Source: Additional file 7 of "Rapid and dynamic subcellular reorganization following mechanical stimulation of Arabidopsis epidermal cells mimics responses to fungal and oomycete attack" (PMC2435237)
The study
The authors press a fine glass or tungsten microneedle gently on the surface of living Arabidopsis thaliana cotyledons and use confocal microscopy to film GFP-tagged actin, microtubules, endoplasmic reticulum or peroxisomes in the epidermal cells. They ask whether physical pressure, such as an invading fungus or oomycete might exert, affects the organization of the cell.

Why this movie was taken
It is the control for the microtubule experiments. The title and text describe a cotyledon not touched with a needle; the caption also mentions a needle contact point, apparently wording carried over from other captions. The plants express TUA6-GFP (GFP-tagged alpha-tubulin; green), which reports microtubules and tubulin. Single panel, 63x dipping objective. All 100 images are single optical sections in the same focal plane, unlike the projections used in most of the other movies, taken 3-4 s apart for about 6 min. Playback is about 18 times real time. No clock or scale bar is visible in the frames supplied.

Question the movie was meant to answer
How does the microtubule array look and behave over several minutes in epidermal cells that have not been touched?

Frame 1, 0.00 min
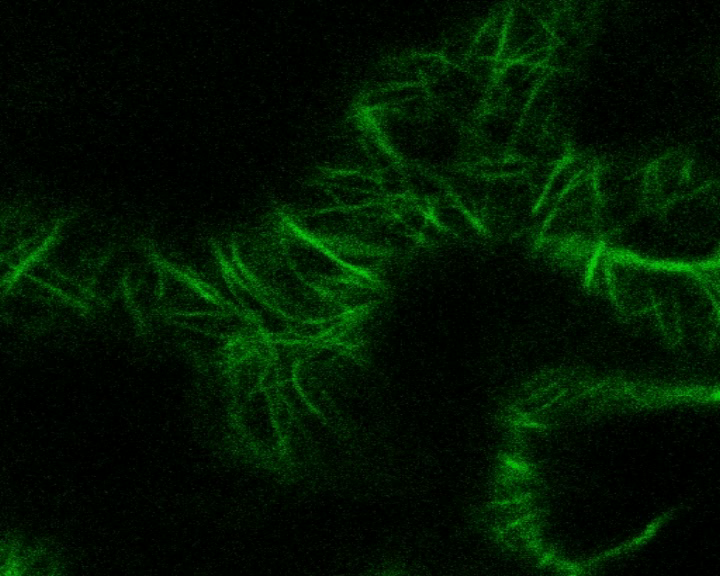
Pavement cells of the cotyledon epidermis interlock like jigsaw pieces, and most of each cell is vacuole, with a thin layer of cytoplasm pressed against the wall. In that layer lie the cortical microtubules, polymers of alpha- and beta-tubulin held close to the plasma membrane. From other work, they continually grow, shorten and treadmill, bundle where they meet at shallow angles, and guide the cellulose synthases that reinforce the wall, so their arrangement bears on cell shape and may respond to mechanical stress. The study asks whether pressing on a cell reorganizes them; this untouched leaf shows how much they change on their own.

At the start, the cells hold a well-polymerized array: TUA6-GFP marks many separate filaments, straight or gently curved, set in a weak haze that is probably free tubulin plus out-of-focus polymer. Neighbouring regions differ in orientation, with parallel sets in some stretches and crossing filaments in others, and no single site draws them together. The thicker, brighter strands are probably bundles, or cortex seen edge-on along side walls. Because this is one optical section through a curved surface, the dark areas are probably cell interior or cortex outside the focal plane, rather than regions lacking microtubules. Dynamics cannot yet be judged.

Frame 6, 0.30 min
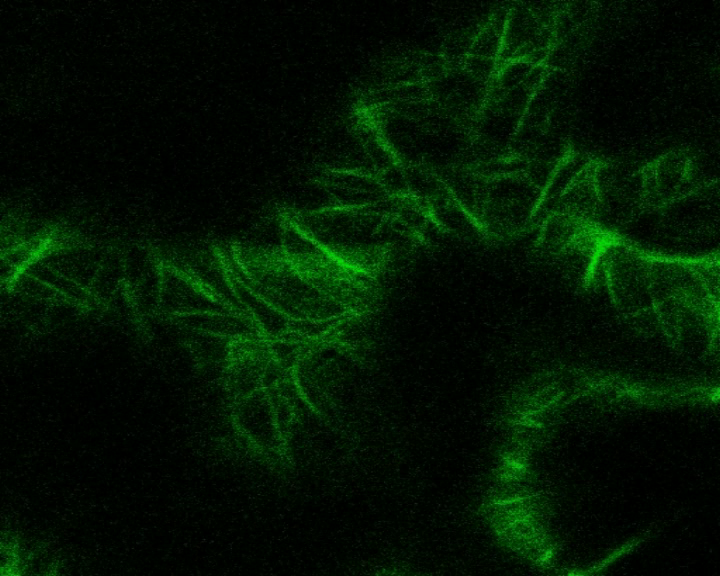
The cortical array holds its layout while the cytoplasm beneath it moves. Over these 18 seconds, most TUA6-GFP filaments keep their position, angle and curvature, including the prominent central bundles and the crossing sets in the lobes, as expected for polymers tethered to the plasma membrane. A few fine filaments become clearer or fainter, but the interval is too short to separate growth or shortening from slight changes in focus.

The diffuse signal changes more: it builds up around the central bundle late in the interval, and the thick band at the right thins and then partly recovers while the short filaments beside it stay put. This is probably streaming cytoplasm carrying unpolymerized tubulin through the optical section, driven, from other work, by myosin on actin. Some thick strands that I read as bundles or edge-on cortex, including the lower one that shifts and fades at its far end, may therefore be tubulin-rich cytoplasm. Without any touch, then, local brightening need not mean new polymer.

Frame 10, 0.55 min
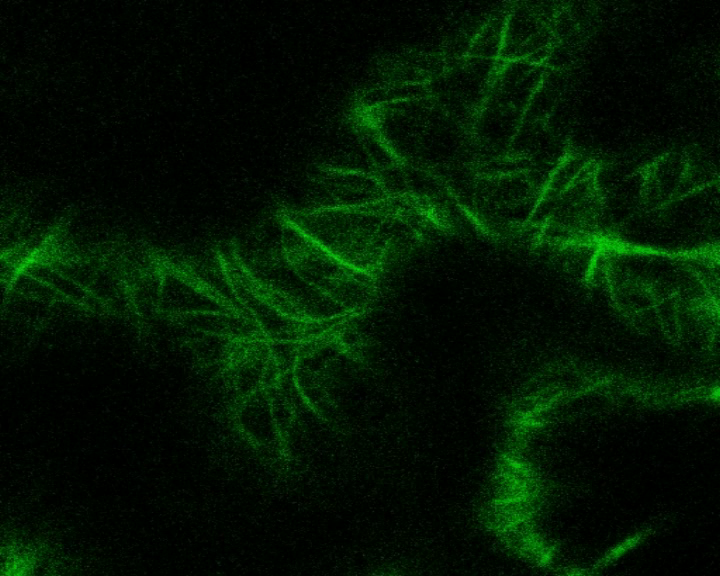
The cytoplasmic haze clears from around the central bundle while the cortical array stays in place, which strengthens the streaming explanation. The diffuse TUA6-GFP beside that bundle thins within several seconds and has largely dispersed by the end, yet the bundle and the curved filaments below it keep their positions and shapes. A local gain of signal that is lost this quickly, with no filaments dismantled, fits a passing pocket of tubulin-rich cytoplasm better than polymerization and disassembly. The broad patch beside the right-hand strand similarly narrows while the short, stout filament there persists.

As the haze clears, a fine arc below the central bundle becomes distinct. Traces of it were already present, so it was probably unmasked rather than newly built. A short filament rising from the bundle's inner end also becomes clearer and might be growing, but a slight focus change could do the same. The filaments still converge on no common site.

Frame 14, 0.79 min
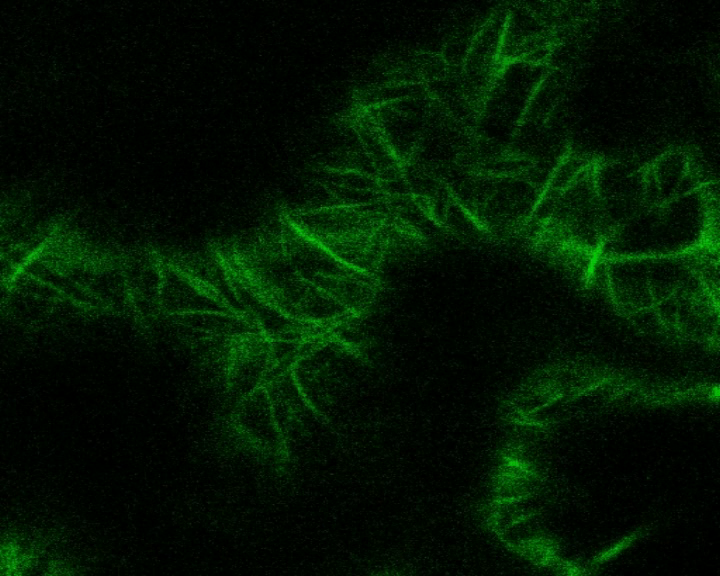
The cytoplasm keeps redistributing while the cortical array stays anchored, and the two now separate most clearly beside the short, stout filament. The thick strand next to it slims within about 4 seconds; later its far end bows and merges with a growing pool of TUA6-GFP signal, yet the stout filament keeps its place and angle. This strand is therefore probably mostly tubulin-rich cytoplasm bordering or crossing the vacuole, reshaped by streaming, rather than a microtubule bundle. In the lower cell margin, haze thins late and short filaments oriented across the band stand out, probably unmasked rather than newly made.

Haze also returns around the central bundle without displacing it. In the upper lobe, one side of a crossing filament fades, which could be depolymerization at an end or a small focus change. Individual filaments may thus be turning over, but the array's mixed orientations persist.

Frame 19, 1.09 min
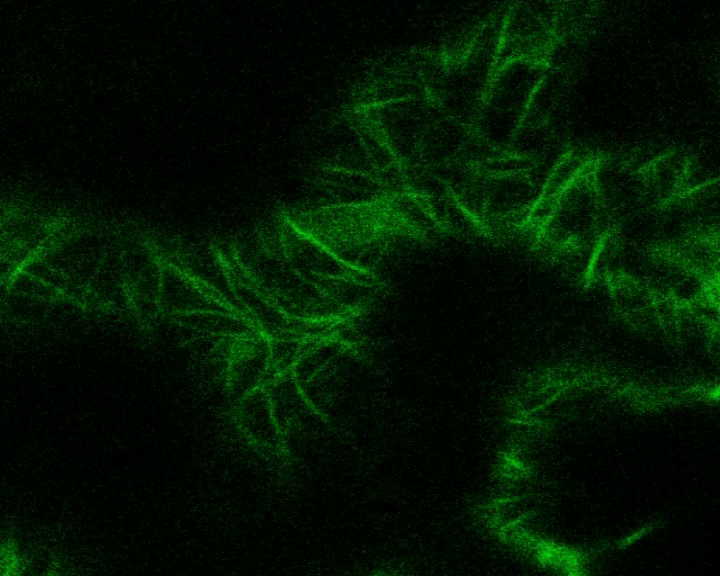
The cytoplasmic strand beside the short, stout filament breaks up within about 10 seconds, while that filament keeps its place and angle. The strand is still continuous early on, then thins and disappears. The tubulin-rich pool at its far end shifts toward the upper edge of the cell, and diffuse TUA6-GFP signal later spreads across the strand's former base. Such rapid loss and redistribution supports streaming cytoplasm, probably a strand crossing or bordering the vacuole, rather than a dismantled microtubule bundle. Haze also gathers beside the central bundle without moving it.

The array itself now shows a better candidate for turnover. Between the stout filament and the central bundle, a short filament becomes longer and clearer toward the cell margin, running nearly parallel to its neighbour, and stays that way in successive frames. This is probably polymerization, perhaps alongside an existing microtubule, although unmasking or a small focus change could contribute. Most surrounding filaments persist, so untouched cells combine a stable overall layout with probable local remodelling.

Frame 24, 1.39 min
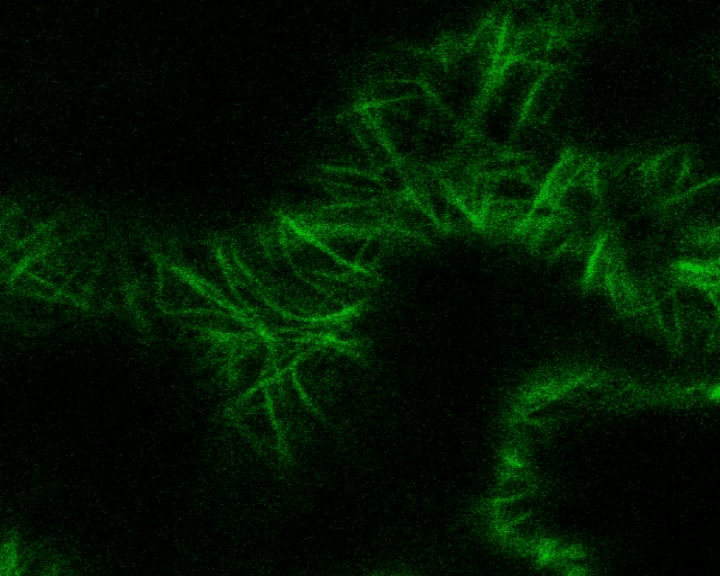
The cytoplasm rebuilds a strand where one broke up about 10 seconds earlier, while the cortical array stays anchored. Near the short, stout filament, tubulin-rich signal is diffuse at first, then a bright strand appears within about 4 seconds and later shortens and changes shape. The stout filament keeps its place and angle throughout, so this again fits streaming cytoplasm better than microtubule assembly. In the lower cell, a short, isolated streak inside the margin shifts toward the margin and disappears within about 10 seconds, probably a cytoplasmic strand being drawn in or leaving the optical section.

The haze beside the central bundle also clears, and a long filament descending from the upper lobe can then be followed more continuously, probably by unmasking. Near its end at the cell margin, two fine filaments diverge from the foot of a neighbour; both were already faintly traceable, so neither is clearly a new branch.

The lobe below the curved set of filaments gives firmer evidence of remodelling. An oblique filament crossing the others there, only a short faint segment at the start, has strengthened steadily and now spans most of the lobe, probably by polymerization or bundling along its track. The untouched array still shows no shared focus or reorientation.

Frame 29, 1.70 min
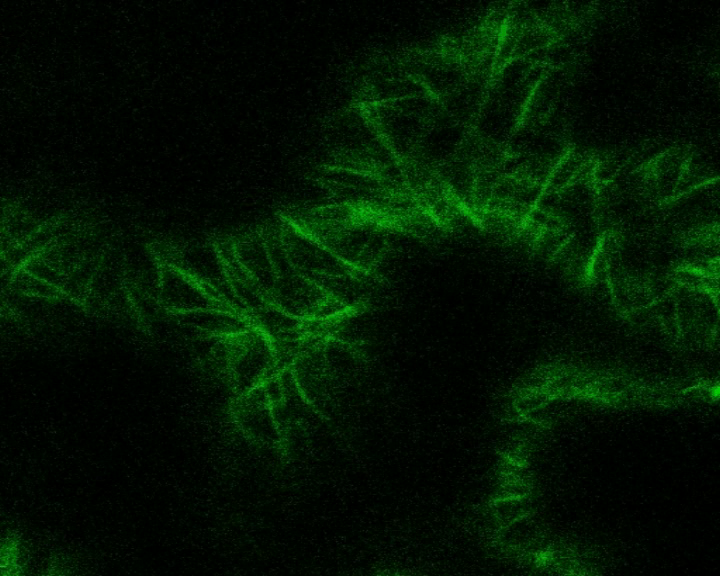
The cytoplasm shifts again beneath a largely fixed array, gathering along the inner cell margin beyond the central bundle. There, diffuse TUA6-GFP signal builds over the last 8 seconds into a broad, soft patch. It has no filament-like edges, and the filaments beside it keep their angles, so it is probably another pocket of tubulin-rich cytoplasm streaming in rather than new polymer.

Elsewhere haze thins: a thick oblique filament nearer the stout one narrows to a fine line on the same track, and fine filaments beyond the stout one stand out. The narrowing could be loss of a bundled partner, but clearing cytoplasm or a slight focus change would look similar.

Of the two fine filaments diverging from their neighbour's foot near the end of the descending filament, the upright one stays traceable. The more angled one fades within about 8 seconds and can be followed again by the end, so its brief loss was probably masking or a focus change rather than depolymerization. Even with such small changes, the untouched array keeps its mixed orientations.

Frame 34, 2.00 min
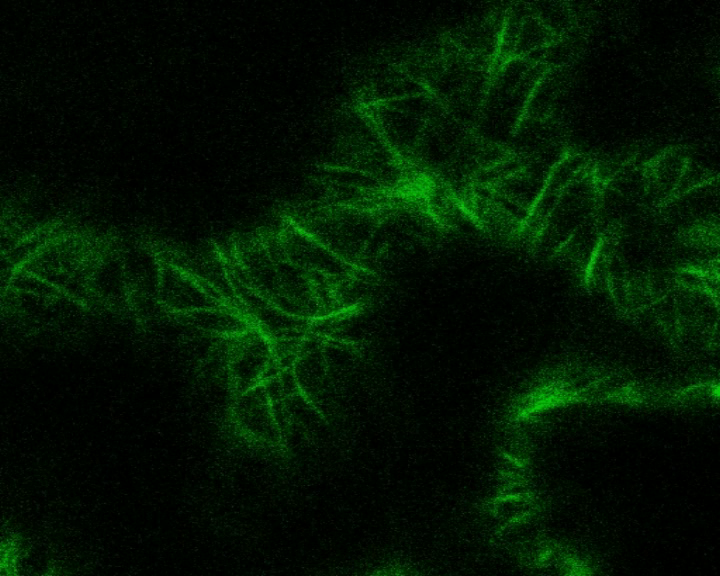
The cytoplasm moves its tubulin-rich pool along the inner cell margin while the cortical array stays anchored. The diffuse TUA6-GFP patch that had gathered there spreads past two short oblique filaments over about 10 seconds, then clears on the far side and condenses within about 4 seconds into a compact spot at the foot of the long filament descending from the upper lobe. The two oblique filaments keep their places throughout, and fine filaments appear where the haze left, so this is probably streaming rather than assembly. The spot makes nearby filaments look focused on it, but they already had these angles; they have not reoriented. Even an untouched cell can briefly show such a bright focus.

In the lower cell, signal builds more steadily at the bend as the adjoining band narrows, probably another cytoplasmic pool. In the left lobe, one long diagonal strand fades along its middle, perhaps from partial depolymerization or loss of a bundled partner, although a small focus change could contribute.

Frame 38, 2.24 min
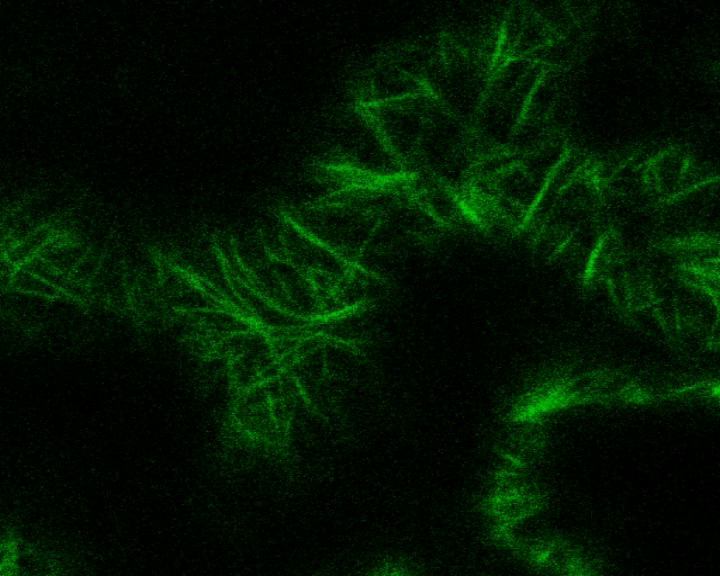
The cytoplasm pulls its bright spot apart and re-forms it while the array stays anchored. The TUA6-GFP spot at the foot of the descending filament shifts away from the inner margin within about 4 seconds, spreads, condenses again, then gives way to a strand reaching toward the outer margin. The descending filament keeps its track, so these are probably tubulin-rich pockets and strands moving through the optical section, not a microtubule-organizing center. The focus lasted only about 10-15 seconds. Meanwhile signal gathers around a neighbouring oblique filament, and in the lower cell haze blurs the short filaments across the margin.

The array also gains and loses polymer. Beside the curved set, the fine filament that rose from the long straight filament's inner end since about 0.5 min now continues on the other side of it, toward the curved bundle, crossing by 2.18 min. This is probably a microtubule growing over another without displacing it, although clearing haze or a focus change could contribute. In the lobe below, a curved filament present since the start begins to lose the half nearest the curved bundle, while its far part remains. That one-ended loss, on a track with little haze, fits depolymerization.

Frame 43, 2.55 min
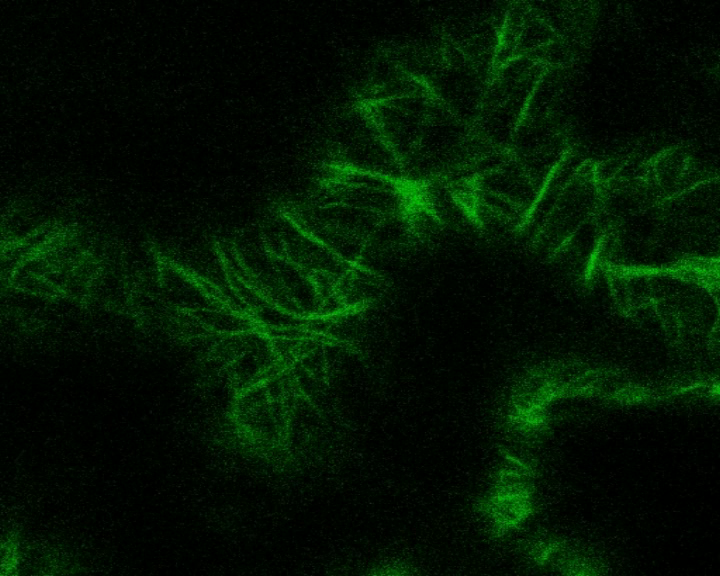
The cytoplasm gathers again at the foot of the descending filament, while the array around it stays anchored. TUA6-GFP haze first thickens around the neighbouring oblique filament. Within about 8 seconds it thins there as signal builds at the descending filament's foot, forming a compact, star-shaped pool that lasts to the end. The strand from the outer margin narrows and tilts into this pool, so it is probably cytoplasmic too. I treated the earlier focus as a passing pocket, but its return suggests a recurring meeting point for cytoplasmic strands, probably on actin tracks. Adjacent microtubules keep their angles, so nothing suggests an organizing center.

A strand also re-forms beside the short, stout filament, straightening until it meets it, without moving it. In the lower cell, the pool at the bend spreads out and fades.

Turnover continues more slowly. The fine filament crossing the long straight one persists, which favours a real microtubule over momentary unmasking, though it does not prove it grew there. The curved filament in the lobe below has now lost nearly all of its half nearest the curved bundle. Beyond the outer oblique filament, a fine filament parallel to the cell's outer margin has a tip that advances step by step away from that filament, as a growing microtubule end would.

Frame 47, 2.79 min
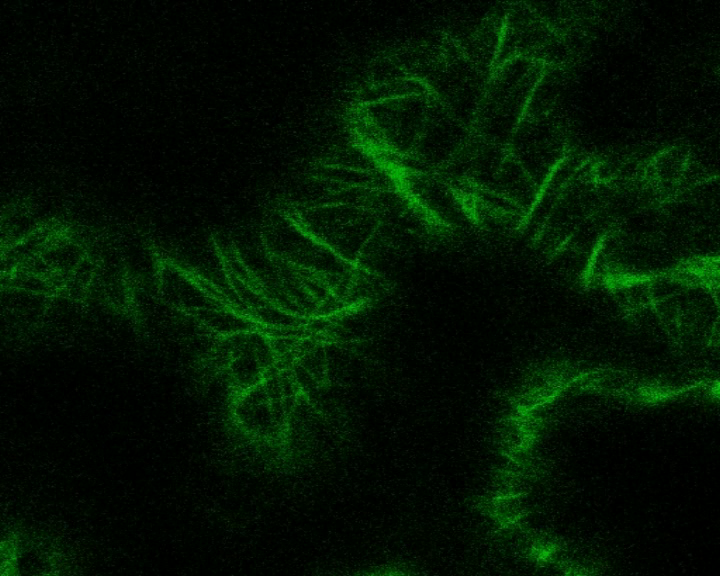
The cytoplasm redraws its star-shaped pool into a strand along the descending filament, while the surrounding array stays anchored. TUA6-GFP signal spreads both ways along that track within about 8 seconds, linking the upper lobe to the inner margin as the arm toward the outer margin fades. By the end the new strand is broader, softer and curved at its upper end. In Arabidopsis epidermal cells, microtubule plus ends grow at about 7 µm per minute (PMC5443160), too slowly to build such a strand this fast, so this is probably streaming cytoplasm following or overlying the filament, rather than rapid bundling. The adjacent oblique filaments keep their angles, and the pool again proves transient.

In the lower cell, haze thins and short transverse filaments show more clearly along the margin, probably unmasked. The strand beside the stout filament thickens near its base without moving that filament.

True growth shows instead beyond the outer oblique filament, where the tip of the fine filament along the outer margin keeps advancing at a steady pace and crosses the short filaments in its way. The filament crossing the long straight one keeps both ends about where they were.

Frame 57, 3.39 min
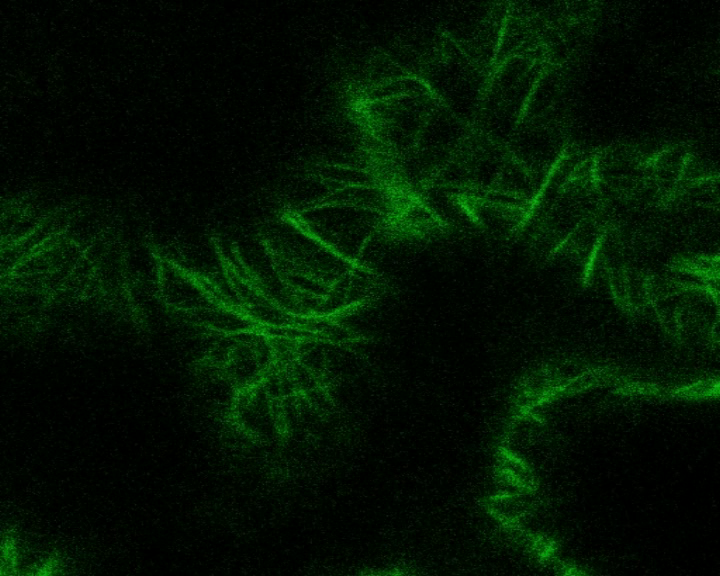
The cytoplasm drains out of both of its prominent strands, exposing the anchored array beneath. Beside the short, stout filament, the strand thins within about 7 seconds and is gone by 2.97 min. Fine curved filaments then stand out where it lay, and the stout filament has not moved, so this was very probably tubulin-rich cytoplasm rather than a microtubule bundle. Along the descending filament, the broad strand narrows to a thin line by 3.09 min, then TUA6-GFP signal spreads again into a soft pool at its foot. The pool's return supports a recurring meeting point for streaming cytoplasm, while the filament's lower end stays traceable through it.

Haze also thins along the lower cell's margin, leaving its short transverse filaments sharper. In the upper lobe, a fine diagonal filament that was already faintly present becomes easier to follow across the lobe, probably by unmasking.

The array gains filaments meanwhile. The fine filament along the outer margin, beyond the outer oblique one, reaches the oblique filaments farther along the cell by about 3.0 min, after some 85 seconds of steady lengthening. At the inner margin, two fine parallel filaments become clear between the descending filament's foot and the outer oblique filament and stay, probably new polymer. The filament crossing the long straight one persists, and the array keeps its mixed orientations.

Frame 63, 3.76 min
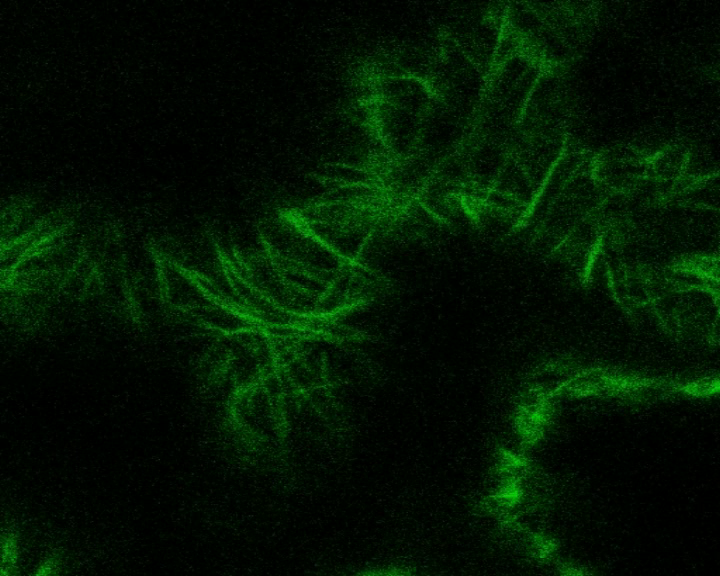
The cytoplasm shifts its tubulin-rich pockets again, this time loading the bend of the lower cell while the cortical array stays anchored. There, TUA6-GFP signal condenses from about 3.58 min and swells into a rounded clump by the end, as haze blurs some of the short transverse filaments below. A thin strand also straightens across the inside of the bend, then merges into broader signal. Because a similar pool gathered and dispersed here earlier, this is probably recurrent streaming rather than new polymer.

At the foot of the descending filament, the pool loosens. Signal first extends up one side of the upper lobe, then fades there from about 3.64 min, while a soft track persists obliquely toward the top of the lobe, probably another route for cytoplasm.

The fine diagonal filament in the upper lobe fades only in part: within about 10 seconds its half toward the lobe's outer side becomes hard to follow, while the half nearer the outer oblique filament stays clear on the same track. Shortening from one end would look like this, though the faint half could also have left focus. The filament crossing the long straight one persists, and the mixed orientations remain.

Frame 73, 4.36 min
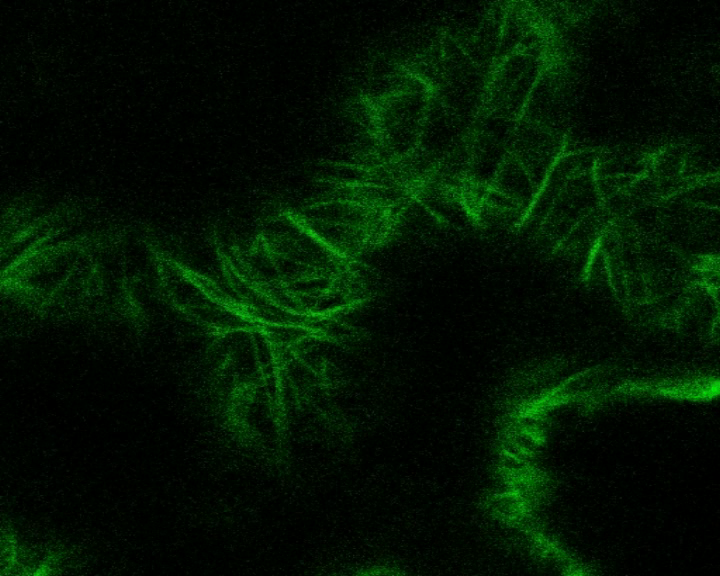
The array remodels most clearly now, around the long straight filament, while cytoplasm keeps streaming. As the pool at the descending filament's foot clears, two fine parallel filaments emerge from there and extend toward the long straight filament, almost reaching it by the end. Their track lay empty before the pool formed, so they are probably newly grown microtubules, perhaps one guiding the other. Between about 4.1 and 4.3 min, the long straight filament loses its inner end and the fine filament crossing it loses its outer arm, as expected if both depolymerize from one end. From other work, a growing microtubule that meets another at a steep angle may shrink or cross over (PMC4715342), but which ends are growing here cannot be told.

In the lobe below the curved bundle, two nearly parallel strands draw into one brighter strand, probably by bundling.

The cytoplasm moves a dense pocket through the upper lobe: TUA6-GFP signal gathers along the lobe's outer side by 3.88 min, spreads down that side by 4.06 min, then thins to a strand and haze. A long oblique filament there becomes nearly continuous, partly by unmasking. In the lower cell, the clump at the bend disperses, but another pool slides along the margin toward the bend and haze covers the short transverse filaments by the end.

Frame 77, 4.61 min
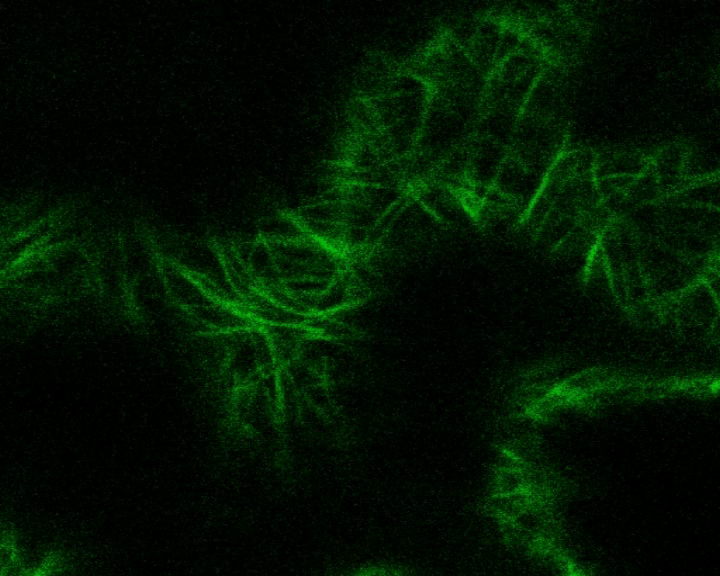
The cytoplasm sends a dense pocket along the lower cell's margin toward the bend, one of the clearest directional movements so far. Tubulin-rich signal starts thickest in the far part of the band, leads with a distinct pool by 4.48 min, and reaches the bend by 4.61 min, slowing as it arrives while the band behind it dims. The pool travels roughly ten times faster than the tip of the fine filament that grew along the outer margin between 1.5 and 3.0 min, as expected for streaming rather than polymer assembly.

Just below the bend, signal drains away and leaves a gap. The short bars there open into a ring-like outline by 4.42 min and are then lost, so these were probably thin cytoplasm. The transverse bars farther down hold the positions they have had since the start, so they are probably cortical microtubules.

Near the stout filament, a clump stretches into an oblique strand reaching the inner margin, while that filament stays put. The long straight filament does not regain its inner end; new haze around that end only makes it look brighter, and by the last frames its outer half also weakens. The two parallel filaments from the descending filament's foot sharpen and persist. The untouched array thus changes individual filaments while keeping its mixed orientations.

